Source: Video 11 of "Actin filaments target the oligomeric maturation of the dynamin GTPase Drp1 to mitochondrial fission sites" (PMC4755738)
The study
The authors use live-cell microscopy of human U2OS osteosarcoma cells, plus biochemistry with purified proteins, to study how the dynamin-family GTPase Drp1 behaves on mitochondria and whether actin filaments have a role in mitochondrial division.

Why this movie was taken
It looks at actin, Drp1 and mitochondria together in a cell given no stimulus. The cell transiently expresses mApple-F-tractin (actin filaments) and mito-BFP (mitochondrial matrix); the matching figure legend says it is from the gDrp1-U2OS line, which stably expresses GFP-Drp1 with endogenous Drp1 partly suppressed. The caption does not give the display colours; from a similar movie in the paper they are probably mitochondria red, actin green and Drp1 blue. Single confocal plane in the dorsal region of the cell, chosen to avoid the abundant actin structures lower down. One merged panel, one frame every 3 s, clock in min:sec from 00:00 to 02:03. Scale bar 1 µm.

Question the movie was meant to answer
In an unstimulated cell, how do actin filaments and Drp1 puncta relate, in position and timing, to the mitochondria and any change in their shape or continuity?

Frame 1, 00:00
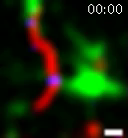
Drp1 has already assembled on an intact mitochondrion in this unstimulated cell, so the question is whether any of these assemblies goes on to divide it, and what actin does there. Drp1 is a cytosolic GTPase that binds receptors such as Mff on the outer membrane and oligomerises into puncta. From other work, a mature Drp1 ring hydrolyses GTP and constricts the tubule, but many puncta never lead to division. Actin filaments, which can be polymerised by INF2 on the ER [PMC4574297], are proposed to pre-constrict the tubule or to help Drp1 oligomerise.

Assuming the channel assignment from the similar movie, the matrix marker fills one curved tubule about 7 µm long. The brightest Drp1 punctum spans its width roughly 2 µm from the free lower end, a second sits near the upper end and a faint one lies at the bend. Matrix signal continues through the bright punctum without a clear gap or narrowing, so Drp1 assembly here precedes any visible division. A dense F-actin mass lies beside the tubule, its tapered edge reaching toward that punctum, with only a trace of F-actin on the tubule's far side. Another F-actin structure meets the upper end near the second punctum. This proximity could be functional or chance; timing will have to tell.

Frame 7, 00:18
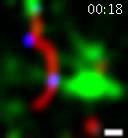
Drp1 is redistributing on the upper part of the mitochondrion, while its assembly nearer the free lower end holds its position. By 00:06 the upper-end signal has weakened and moved farther up, where it persists beside the F-actin structure. A stronger punctum now sits at the outer edge of the bend; it stays there, varying in brightness, and is at its brightest at 00:18. Because the upper Drp1 moves away from the bend, the bend punctum more likely grew by recruitment onto the faint assembly already there than by the upper oligomer sliding down, although 3 s sampling cannot exclude exchange between them.

The lower punctum still spans the tubule beside the tapered F-actin edge, and the matrix runs through it unbroken. It is therefore a stable assembly that has not divided the tubule in 18 s. The matrix is somewhat dimmer overall, which could be bleaching or focus drift.

F-actin is building up at the lower Drp1 site. A faint strand now runs from the dense mass across the tubule onto its concave side, and its signal there has risen by about half or more since 00:00, while actin along the neighbouring tubule stays low. Drp1 was already assembled before this strand grew, so the strand did not found the assembly within this movie, though it could support it.

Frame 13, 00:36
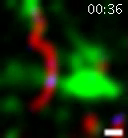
Drp1 disassembles at the bend without dividing the mitochondrion, and the lower assembly also loses about half its Drp1, although it keeps its site. The bend punctum loses more than half of its signal by 00:24 and is almost gone at 00:36, yet the matrix stays continuous there and the bend only becomes a little sharper. This oligomer was therefore probably non-productive, its subunits returning to the cytosol or sliding away, although movement out of the confocal plane could also dim it.

At 00:21 the lower assembly dims and stretches along the tubule toward the free end, and by 00:24 a separate punctum sits about 1 µm nearer that end. The lower oligomer may have shed this piece, or a new one may have formed. It and a brief punctum at the tip (00:27) soon weaken, which fits continual turnover with few assemblies maturing.

Meanwhile F-actin at the lower site keeps growing. The strand from the dense mass now crosses the tubule and spreads on its concave side, with about twice its signal at 00:00. Actin thus rises while Drp1 falls, so more local actin does not mean more Drp1 at the same moment, and no constriction is resolved yet.

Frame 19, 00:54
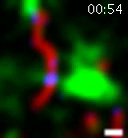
Drp1 re-accumulates at the long-lived lower site after its dip, and it does so where an F-actin strand has built up over the preceding half minute. The punctum jumps back in one 3 s step at 00:39 and by 00:51–00:54 reaches across the full width of the tubule and slightly past its edges, as expected if Drp1 wraps the outer membrane; a ring cannot be resolved here. The total is then similar to that at the start, so this is recovery rather than growth to a new level. Matrix signal still overlaps it and continues on both sides, so no division is visible. A weaker Drp1 patch just above it flickers and is clearer at 00:54; it might feed the main assembly, but no merging is seen.

At the upper end, Drp1 gathers near the tip at 00:45, then by 00:51–00:54 lies at the side touching the F-actin structure, through sliding or new assembly. The bend keeps only a faint residue and straightens somewhat.

The actin strand across the lower site peaks at about 00:42–00:51, at roughly twice its initial signal, while the dense mass also spreads somewhat. Actin build-up therefore precedes this return of Drp1. That order is compatible with actin helping Drp1 oligomerise, but it is one correlation, and focus drift could add to the change.

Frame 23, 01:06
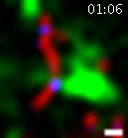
The Drp1-bound site near the lower end is being bent and drawn closer to the dense F-actin, and the first hint of constriction may be appearing just beside it. Drp1 holds its full-width assembly throughout. Between 01:00 and 01:06 this site shifts about 0.4 µm toward the free end and the actin edge, leaving a sharper angle in the tubule. At 01:06 the matrix is thinner and dimmer about half a micron above the Drp1, close to where the F-actin strand crosses the tubule. Membrane squeezing could produce this, but so could the kink or a tilt out of the plane, and matrix signal still reaches the punctum from both sides. The F-actin mass barely changes, so the mitochondrion seems to move toward it, by pulling or by its own motility.

The upper end separates from its F-actin structure while Drp1 gathers into a compact punctum just below the tip by 01:03, so persistent contact with that actin is not needed to keep Drp1 assembled. A matrix bulge starts beside this punctum at 01:00–01:03 and is a short side extension by 01:06, either a growing branch or a tubule entering focus.

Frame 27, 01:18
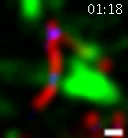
Drp1's long-lived lower site now shows its strongest sign of constriction: matrix signal drops out where Drp1 sits. Drp1 reaches its highest total at 01:12 with matrix overlapping it. At 01:15–01:18 the assembly loses more than half its signal, becomes narrower and sits about 0.4 µm higher along the tubule, while the matrix there falls to roughly a quarter of that in the flanking segments, which stay bright. Squeezing of the matrix with loss of Drp1 subunits, as expected during GTP-driven constriction, would explain this, but the ends have not separated and a thin connection may remain. The kink relaxes and the site moves slightly back from the dense actin, so sustained pulling toward it is unlikely.

The F-actin strand still crosses the tubule at this site. It is slightly past its maximum and shows no new burst, so actin was in place when the matrix narrowed.

The faint matrix extension lengthens steadily, its tip advancing well over 1 µm between 01:06 and 01:18 to overlap a small F-actin patch above the dense mass. A tip that advances frame by frame favours real growth, perhaps motor-driven, over a tubule coming into focus. Drp1 persists where the extension meets the main tubule, perhaps at a branch point.

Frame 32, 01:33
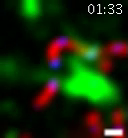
Drp1's long-lived lower site has now divided the mitochondrion. Drp1 keeps its narrow, matrix-poor assembly until 01:24, then at 01:27 resolves into two parts, one on each facing end. At 01:30 a Drp1-positive bridge still links the ends with almost no matrix, probably a thin outer-membrane tether coated with oligomer. By 01:33 the bridge is gone, the matrix ends are about 1.4 µm apart, and each keeps a Drp1 cap. Drp1 thus sat here for over a minute, but matrix loss to separation took only about 15–18 s. The upper end does most of the retracting.

The F-actin strand still crosses the gap but weakens from about 01:24, with no new burst. Actin was therefore present before and during scission and declines as the ends part.

On its other side, the same mitochondrion joins a neighbour. The extension's tip has no link at 01:21, but at 01:24 its matrix signal runs into a tubule that has just come into view, and the link strengthens to 01:33. This could be fusion, tight contact or overlap, since the neighbour appeared in the same interval. At the same time the upper tip folds into a hook continuous with the extension, so tension along it may help draw the upper end away. Drp1 appears progressively farther along the extension, reaching the actin patch by 01:33, through sliding or fresh assembly.

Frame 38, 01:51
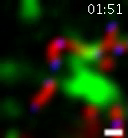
The division holds: the two daughter mitochondria stay roughly 1.2–1.4 µm apart, measured between their matrix ends, for 18 s without rejoining, so this is more than a brief gap in matrix signal. Drp1 disassembles unequally from the new ends. Most is lost from the lower daughter's end by 01:36, leaving a faint residue, while the upper daughter keeps a cap that dips at 01:48 and recovers by 01:51. Residual oligomers probably exchange subunits with the cytosol after scission. A Drp1 punctum at the lower daughter's far tip, clearest at 01:51, could be fresh assembly.

F-actin now withdraws from the cut site. The strand that crossed it fades to about half of its 01:33 signal and the edge of the dense mass draws back, whereas the F-actin patch on the matrix extension becomes more prominent. The loss at the cut is therefore not a simple loss of focus or bleaching, and suggests that this actin disassembles or moves once the ends have separated.

The extension stays continuous with the neighbouring mitochondrion, and Drp1 shifts to the patch's far edge by 01:42–01:45 without visible division there. The neighbour extends a branch from 01:36, which carries Drp1 at its tip by 01:51, perhaps through motor-driven pulling. Its faint link to a rounded matrix body weakens, but focus drift could explain that.

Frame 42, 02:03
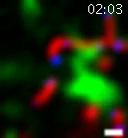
The division persists to the end of the movie: the daughter mitochondria remain apart 30 s after scission, and the gap widens slightly to about 1.6 µm. Drp1 still turns over on the new ends. The upper daughter's cap is dim at 01:54–01:57, then brightens clearly by 02:00–02:03, probably through fresh recruitment from the cytosol. The lower daughter's weaker cap also brightens briefly at 02:00, while its far-tip Drp1 mostly fades. Drp1 can therefore assemble on an end already cut.

The upper daughter's matrix extension remains joined to the neighbouring mitochondrion, with Drp1 near the junction. The matrix signal across the junction strengthens and is nearly even with the neighbour's by 02:03. That favours a fused or closely apposed tubule over a brief touch, but without a matrix-mixing assay overlap cannot be excluded. The neighbour's branch lengthens by about 0.7 µm by 02:00, its Drp1-bearing tip leading, and the rounded matrix body stays mostly separate.

The F-actin strand that crossed the cut site is nearly gone by 02:03, and the dense mass has drawn back from it. Meanwhile F-actin between the mass and the patch forms a clearer strand from 01:54, while the extension lies along the patch's edge. Actin thus leaves the finished division site and persists beside the extension; proximity and timing alone do not prove a role at either place.

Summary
Drp1 assembles from the cytosol onto mitochondria, and most of its assemblies come to nothing; here one divided the tubule at a site crossed by an F-actin strand. At 00:00 the matrix marker ran unbroken through a Drp1 punctum spanning the tubule beside a dense F-actin mass. Other Drp1 puncta formed, moved or dispersed, including one at the bend that faded by 00:36 without division. The persistent punctum itself lost about half its Drp1 at 00:21–00:36 and recovered from 00:39, while an actin strand from the mass across the site roughly doubled by 00:42–00:51. Drp1 peaked at 01:12. By 01:15–01:18 it had narrowed and lost matrix signal, consistent with constriction. It split in two at 01:27, a Drp1-positive bridge remained at 01:30, and the daughters were apart by 01:33, each capped with Drp1. They stayed apart to 02:03, while Drp1 persisted unequally on the new ends and the actin strand faded. Meanwhile the upper part's matrix extension became continuous with a neighbouring mitochondrion at 01:24, shortly before separation. Drp1 constriction driven by GTP hydrolysis is known from other work; this movie shows only position, intensity and continuity.

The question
Partly answered. For Drp1 the relation is clear: one punctum marked the future division site from 00:00, matrix continuity failed there at 01:15–01:18, separation came by 01:33, and Drp1 remained on both ends. Drp1 presence alone did not predict division, since the bend punctum dispersed (00:18–00:36). For actin, a strand extending from the dense mass across the site built up over the first 40–50 s, ahead of the renewed Drp1 accumulation (00:39) and the matrix loss. It persisted through constriction and faded after separation. This order fits actin supporting Drp1 maturation and division, but Drp1 was bright before the strand grew and dipped while it was growing, so coincidence remains possible. The initial Drp1 assembly predates the movie. One event, one plane, no actin perturbation, possible focus drift and presumed channel colours limit the answer.

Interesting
1. Drp1 stays unequally after scission. The upper daughter's cap dips, then brightens by 02:00–02:03, with little matrix beneath it. Drp1 may be recruited to a curved, matrix-poor membrane end, although GFP tagging is reported to make Drp1 oligomers resist disassembly [PMC7479153]. The asymmetry is fairly certain here, the cause is not. Test: photobleach caps while imaging an outer-membrane marker, over many divisions, with tagged and untagged Drp1.

2. Matrix at the site falls about 15 s before separation, and a Drp1-positive bridge with almost no matrix follows (01:30). Inner-membrane division may precede outer-membrane scission; in neurons, constriction of the inner compartment is reported to prime division [PMC5472732]. Confidence is low to moderate, because a narrow matrix thread could be unresolved. Test: fast super-resolution imaging of matrix, inner and outer membranes.

3. The mitochondrion joins a neighbour at one side about 9 s before it separates at the other. Its extension advances past an F-actin patch, becomes continuous with the neighbour's matrix at 01:24, and the upper daughter folds and retracts toward it. Pulling along the extension might help part a constricted tubule. The continuity is visible; fusion and pulling are guesses, since the neighbour came into view at the same moment. Test: photoactivate matrix GFP in one partner to detect mixing, then repeat with mitofusins depleted, actin depolymerised or the extension cut by laser.

